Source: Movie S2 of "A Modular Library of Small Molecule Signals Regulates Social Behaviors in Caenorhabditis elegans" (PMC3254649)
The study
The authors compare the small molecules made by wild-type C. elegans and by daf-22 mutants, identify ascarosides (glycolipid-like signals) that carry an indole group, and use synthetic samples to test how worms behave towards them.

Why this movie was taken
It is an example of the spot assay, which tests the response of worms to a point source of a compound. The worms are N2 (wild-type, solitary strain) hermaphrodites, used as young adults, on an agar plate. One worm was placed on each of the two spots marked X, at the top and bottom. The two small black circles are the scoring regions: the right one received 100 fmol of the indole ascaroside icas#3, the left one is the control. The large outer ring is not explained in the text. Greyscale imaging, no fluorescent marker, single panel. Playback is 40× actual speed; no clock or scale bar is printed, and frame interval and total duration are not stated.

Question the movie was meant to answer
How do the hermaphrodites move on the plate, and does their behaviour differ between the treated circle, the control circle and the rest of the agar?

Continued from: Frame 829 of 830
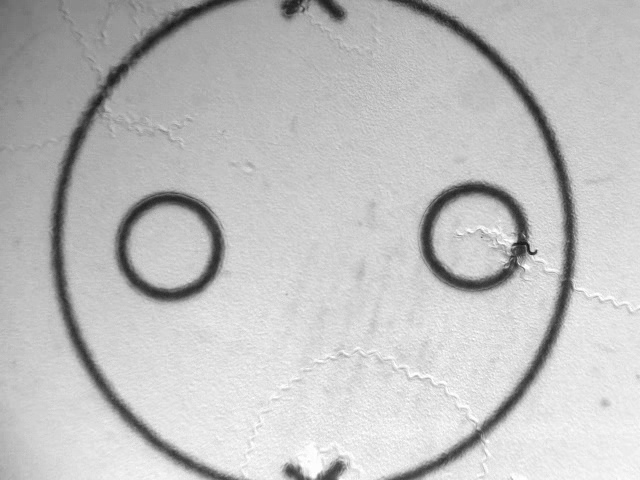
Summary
The worms crawl by passing dorsal–ventral bends along the body, while head sensory neurons sample the agar and can change speed, reversals and turning. At frames 1–37, one worm follows the large ring on the control side and leaves view. Another runs at an even pace, about 0.15 body length per frame, from outside the ring into the icas#3 circle, entering by frame 37. There its travel collapses: after a few more frames it slips back, hesitates and creeps nearly eight times slower (37–73), makes a fast long reversal (by 79), then shuttles with little net travel (87–179). It backs onto the ink by 283, holds a hooked posture, and stays across the ink. It travels least at 411–637, though its head keeps swinging and its body makes small slips. Short strokes grow (637–741), the worm crawls back inside, then turns out (by 819) and partly exits by 829. Probably, chemosensory input suppressed sustained forward drive while leaving reversals and head bending available; other work assigns attraction to indole ascarosides to ASK and AIA neurons [PMC3254651]. No neurons were imaged, and the frame interval is unknown, so durations are given only in frames.

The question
The movie answers this partly. On open agar, both worms make sustained forward runs (frames 1–35) with no reversal seen. In the treated circle, one worm slows, backs up by a quarter body length or more at least five times (73–179), then remains in or across its margin almost to the end, starting to leave only at 829. Behaviour therefore differs clearly between treated circle and open agar, in a way that fits retention and more frequent reversal near icas#3. The approach shows no long-range attraction or early slowing, and the dwelling lies mostly at the margin. No worm entered the control circle, so this movie alone cannot compare the circles. In the companion 10 fmol movie, a worm crossed the control circle and its ink in about 15 frames, pausing only after leaving it, but stayed in or at the edge of the treated circle for over 650, mostly clear of the ink. That makes ink alone a poor explanation for retention, though two animals cannot exclude spontaneous dwelling.

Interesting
1. The worm settles at the circle's margin, unlike the 10 fmol worm, which dwelt mostly inside. It may prefer an intermediate concentration, or the ink may have held it there. Confidence is high for the position, low for the cause. Unmarked plates, solvent-only circles and a dose series would test this.

2. The long reversal matches the entry speed and is several times faster than the forward creep before it (73–79). The compound may weaken forward drive while sparing backward drive, with the reversal triggered as concentration falls. Confidence is high for the speed difference, low for the mechanism. Controlled icas#3 pulses while imaging calcium in AVA, AVB and AIA could test it.

3. Head swings continue while the body barely travels (notably 509–613). Head sampling may be separable from locomotion during low-drive dwelling. Confidence is fairly high for the separation, low for its link to icas#3. Faster imaging with solvent controls, silencing RIS or SMD, and gentle touch to test arousal would help.

